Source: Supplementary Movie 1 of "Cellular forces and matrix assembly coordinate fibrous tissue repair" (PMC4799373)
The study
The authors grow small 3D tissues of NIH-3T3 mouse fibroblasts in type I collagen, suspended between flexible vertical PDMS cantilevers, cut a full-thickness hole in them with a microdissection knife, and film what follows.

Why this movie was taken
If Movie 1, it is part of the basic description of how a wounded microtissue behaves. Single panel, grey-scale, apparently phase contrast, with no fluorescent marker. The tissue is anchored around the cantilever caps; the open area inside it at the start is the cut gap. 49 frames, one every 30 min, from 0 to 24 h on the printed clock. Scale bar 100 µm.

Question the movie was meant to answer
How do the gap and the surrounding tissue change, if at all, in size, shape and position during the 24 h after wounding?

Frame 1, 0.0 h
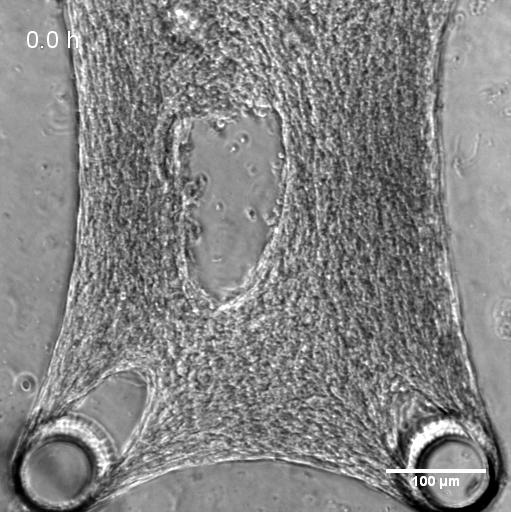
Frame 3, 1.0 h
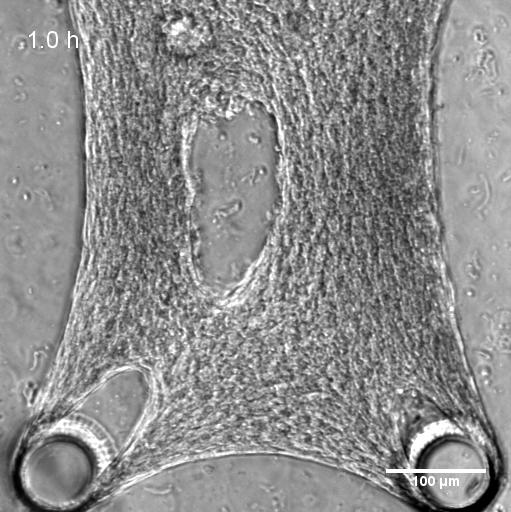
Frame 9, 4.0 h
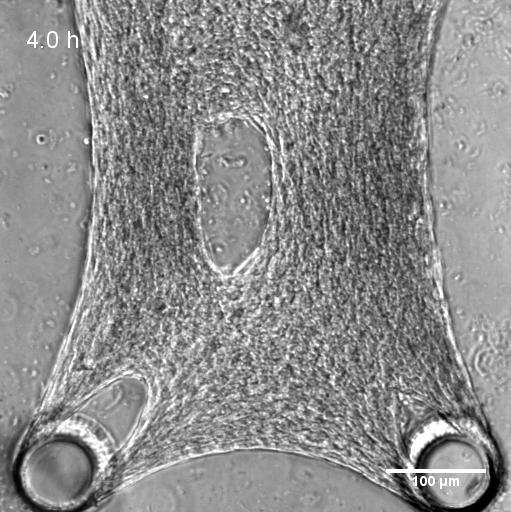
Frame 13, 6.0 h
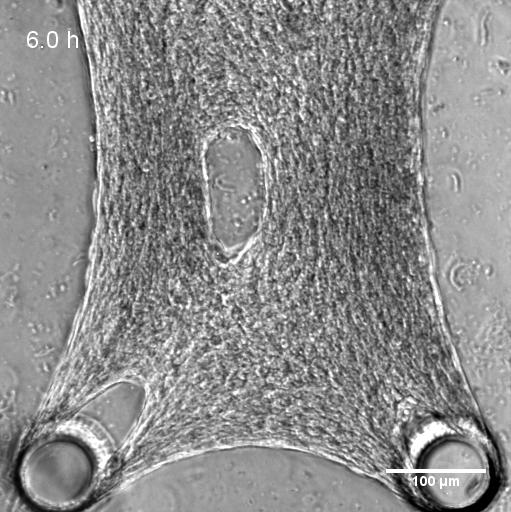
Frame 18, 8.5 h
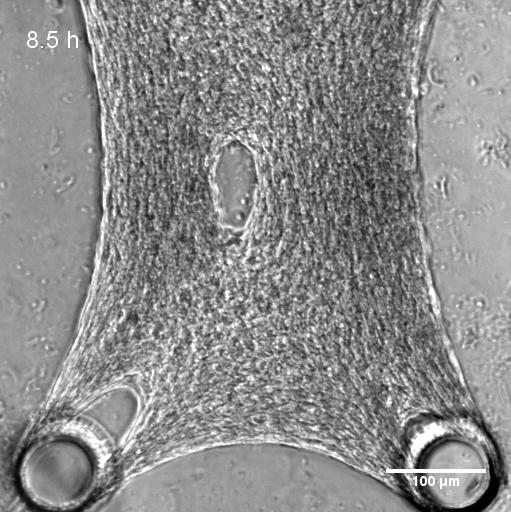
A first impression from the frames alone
The smaller void beside the post outlasts the larger wound. Seen: the smooth-edged opening beside one cantilever starts clearly smaller than the cut, yet it is still recognisable late in the movie. The cut is gone by 16 h, and went from about 41 by 89 µm to closed in about 7.5 h. Inference: size does not set closure time. The void is bounded partly by the post, its rim lies where tension converges on the anchor, and its edge was never freshly cut. Any of these could slow it: a fixed boundary, higher opening tension, or no injury signal. It is a rare control in the same tissue for whether cutting itself speeds gap filling.

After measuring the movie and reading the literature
Tissue flow shuts wound, drags post-side hole open
In one lab-grown fibroblast tissue, a hole beside a support post took a day to nearly fill while a larger cut wound closed in about 15 hours, and tracking shows the tissue moving into the wound but away from the post, pulling against the filling of the smaller hole.

First, what could not be tested. There is one post-side void in one tissue, no void in the other five movies, no unwounded tissue and no cut beside a post. Whether cutting itself speeds filling is therefore open, and the void is not the clean control the first reader hoped for.

The observation holds. The cut wound falls from about 15,000 to 3,000 µm² by 8 h and closes by eye at 14.5-15 h. The void starts near 3,000 µm² and is nearly filled only at 24 h. The post does not drift. From 3,000 to 1,500 µm² the void needs 8 h; three cut wounds need about 2.5, 3.5 and 5 h. The void is slower than 3 of 3. But its edge is not slower than every cut edge: at matched size the s5 wound moves at 1.3-1.45 µm/h, the void at 0.9-1.7.

Tracking the tissue texture shows why the two gaps differ. Between 1 and 9 h both bars beside the wound move in bodily, about 22 and 17 µm, the same across their width. That is about two thirds of the wound's loss of width. Beside the void the arms move in only 6-8 µm, and the tissue beyond its apex moves about 15 µm away from the post. The apex nevertheless gains 21 µm. Relative to the tissue behind it, it has advanced about 36 µm, against 28-32 and 54 µm at the wound's two ends. So the uncut apex is active, but it works against the flow. In s8 the bars move in likewise, and a few points above the left post move away from it.

Flow is not the whole story. Relative to the tissue, the void's sides advance 0-6 µm and the wound's sides 9-13, and the wound's lower end outruns the apex. An injury effect, or the inert plastic wall, may add to this. A small pocket at the right post does not shrink at all from 4 to 24 h.

Supplementary Fig. 2A shows this tissue in the aphidicolin row with the void in view, and nothing in the text comments on it. The paper reports whole-tissue deformation and cells moving toward the wound, so the flow into the wound is known. The opposing motion at a post-side gap is what is left as new; I did not find it in the papers opened. What drives the motion, and whether it is general, is untested. Moulded central holes, cuts beside posts and an unwounded tissue would decide.

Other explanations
1. Cut edge activated by injury, about 15% as main cause. The deciding tests (moulded central hole, cut beside a post) cannot be run here. For: the cut edge in this tissue is the fastest edge, and wound sides exceed void sides even after subtracting tissue motion. Against: the void apex advances as fast relative to tissue as the wound top; the s5 cut edge at matched size is as slow as the void.
2. Fixed inert wall (F127-treated PDMS, Methods) contributes no advancing edge, 10-15% as main cause. For: matched-area times fall faster when all sides move. Against: the rim-length measure leaves that wall out and a difference remains in this tissue.
3. Aphidicolin, under 5%: Supplementary Fig. 2A puts this tissue in the aphidicolin row, but wound and void share the drug. No untreated void exists to compare.
4. Size or curvature alone, under 5%: area was matched; curvature was not.
5. Drift, focus or a post halo, under 3%: post stationary, interior matches open medium, rim moves smoothly. A thin late sheet makes the void's end time uncertain by some hours.

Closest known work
Nearest opened: PMC4799373 (source). Same tissue and movie; whole-tissue contraction and cell entry close central cuts. Left as new: the post-side gap, its time course, and tissue motion opposing it.
PMC10017124 (opened by passages): same model, knife versus laser; later closure rate (6-16 h) not different between injury modes. All gaps were injured; the passages read show no post-side gap.
PMC3764044 (opened by passages): fibroblasts fill uncut scaffold pores, size and curvature set time; days, rigid walls, no tissue flow or cut comparison.
PMC3167843 (opened by passages): in 2D epithelium free space alone starts movement, mainly at the leading edge; bears on the injury-signal rival.
PMC4510701, PMC4309897: abstracts seen only, epithelial gap geometry and non-adherent gaps.
Six searches found no cut versus post-bounded gap in one stromal tissue; a limited search.

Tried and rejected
Variance threshold broke on debris. Isotropic contour caught only the lower wound; its wound areas discarded. Void contour of a check overran the collar; replaced by a check. Wound contours after about 12 h, s8 contours after about 17 h and the 8x matched-area ratio (1,500 to 600) discarded. s8 edge speeds in a check (0.15-0.41) are contaminated by those bad late contours and not used; its 3.5 h for 3,000 to 1,500 ends at 17 h and is approximate. s4 has no scale bar in the frames and is not used in numbers. The void's early side-edge split is noisy (12.8 then 0.0 µm), so only the 1-9 h total is quoted. Rejected claims: void static; void edge slower than every cut edge (s5 overlaps); whole void delay explained by the inert wall alone; by flow alone. My earlier use of outer-edge narrowing as a proxy is replaced by texture tracking.

